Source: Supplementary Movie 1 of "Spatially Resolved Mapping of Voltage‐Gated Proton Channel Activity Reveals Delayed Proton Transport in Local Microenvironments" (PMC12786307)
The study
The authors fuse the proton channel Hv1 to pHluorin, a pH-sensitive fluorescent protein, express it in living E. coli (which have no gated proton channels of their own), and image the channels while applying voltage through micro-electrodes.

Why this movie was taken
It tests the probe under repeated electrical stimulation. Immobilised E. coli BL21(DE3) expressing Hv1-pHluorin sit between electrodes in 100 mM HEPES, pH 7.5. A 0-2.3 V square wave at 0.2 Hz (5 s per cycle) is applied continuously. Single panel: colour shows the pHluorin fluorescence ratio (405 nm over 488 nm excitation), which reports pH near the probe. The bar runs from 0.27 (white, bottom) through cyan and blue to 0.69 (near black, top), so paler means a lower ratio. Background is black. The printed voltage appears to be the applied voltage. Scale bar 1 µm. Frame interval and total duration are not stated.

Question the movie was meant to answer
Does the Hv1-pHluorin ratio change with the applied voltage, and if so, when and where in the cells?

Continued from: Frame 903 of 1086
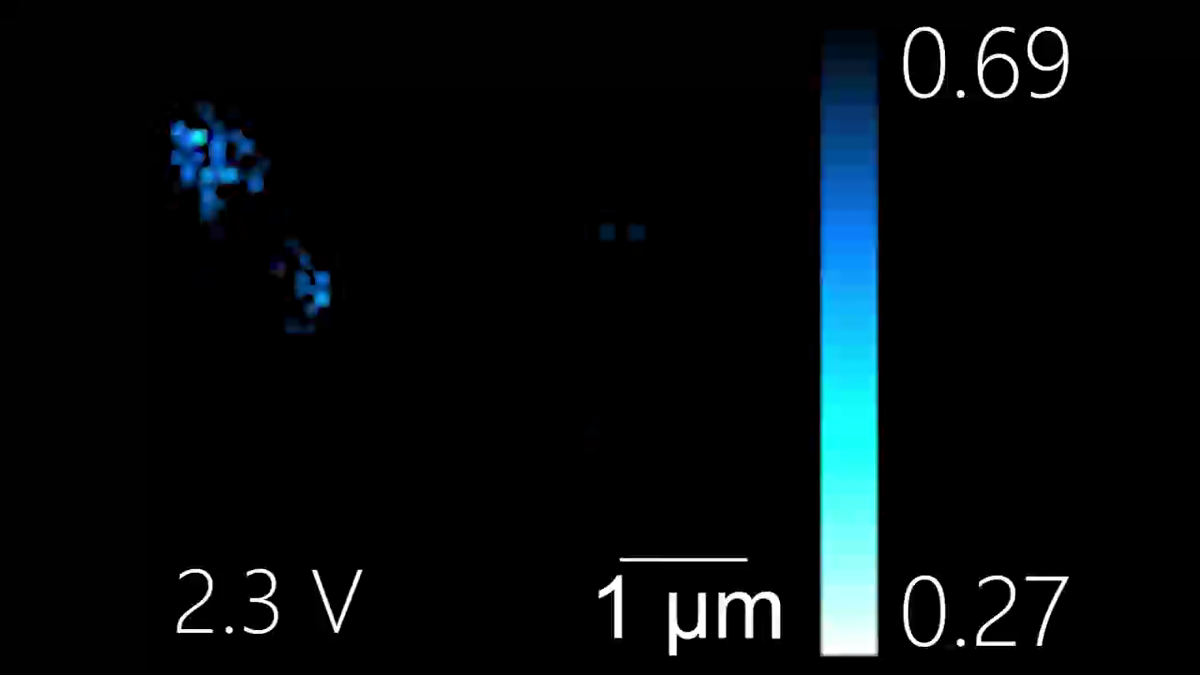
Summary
Hv1 opens when its membrane depolarises and lets protons flow down their electrochemical gradient, usually outward; buffering, leak and metabolism oppose the change. If this is ratiometric pHluorin, proton exit raises the ratio [PMC3086926]. The printed voltage switches every 124-128 frames, so 5 s cycles mean about 50 frames per second; times below use this.

The movie opens in the last 0.35 s of a 2.3 V phase, with the neighbours fading. At 0 V (frames 19-145) all cells slowly fill and fall in ratio, the rod's first-half core from about 0.44 to 0.34. At 2.3 V (frames 147-269) it rises to 0.53 and the neighbours nearly vanish; at 0 V (to frame 393) it returns to 0.40 and the neighbours refill in part. The second rise (frames 395-517) takes the core to about 0.63; it recovers to 0.50 by frame 641. The third (frames 643-765) empties the rod, which recovers only to about 0.60 by frame 889. The fourth (frames 891-1013) empties it within about 1 s, and by the end (frame 1085) only a few pixels have returned.

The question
Yes for the ratio, not proven for Hv1. The ratio rises or leaves the scale at every 2.3 V phase and falls or returns at every 0 V phase, over four full rises and five falls. The rod's core starts to change about 0.1-0.3 s after each step while its signal is well displayed, and half the change takes roughly 0.3-0.8 s. All cells take part. The neighbours and the rod's second half disappear first and its first half last, but they also start nearer the scale's upper limit. No membrane or polar site is resolved: the ratio simply climbs from each cell's middle to its edge, as weak signal would also give. The study's hypertonic movie shows the same fading and refilling in another cell. Single-measurement dips, as at frames 105 and 143, are noise-like. No non-conducting Hv1 control is shown, so electrode chemistry, focus, dimming or native channels remain possible; in other work a 2.5 s stimulus hyperpolarised unperturbed bacteria [PMC6511025].

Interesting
1. The rod's first-half core rests at about 0.34, 0.40, 0.50 and 0.60 at successive 0 V phases. A proton deficit could be accumulating, but bleaching is a strong rival: in the study's bleaching movie, continuous 488 nm light cuts probe fluorescence to about a sixth over 500 exposures, and dim signal would let background weigh more in the ratio. The shift is clear; its cause is uncertain. Test it with longer rests, illumination without voltage, and separate 405 and 488 nm traces.

2. Fading speeds up while recovery slows. The core's half-rise shortens from about 0.8 to 0.3 s over four rises, and its half-recovery lengthens from about 0.3 to 0.8 s over the first four recoveries. An increasingly alkaline cytoplasm should slow Hv1 opening rather than speed it [PMC7718894], so the display limit, bleaching or electrode effects probably contribute. Low confidence. Repeat on a wider scale with fast- and slow-gating Hv1 mutants and a non-conducting mutant.

3. The rod's halves fade and recover unequally. They may be separate daughter cells with different channel amounts, the field may depolarise opposite ends differently, or the weaker half may just start nearer the display limit. The difference is fairly clear, its meaning low confidence. Test with a membrane stain, a voltage dye and reversed electrode polarity.

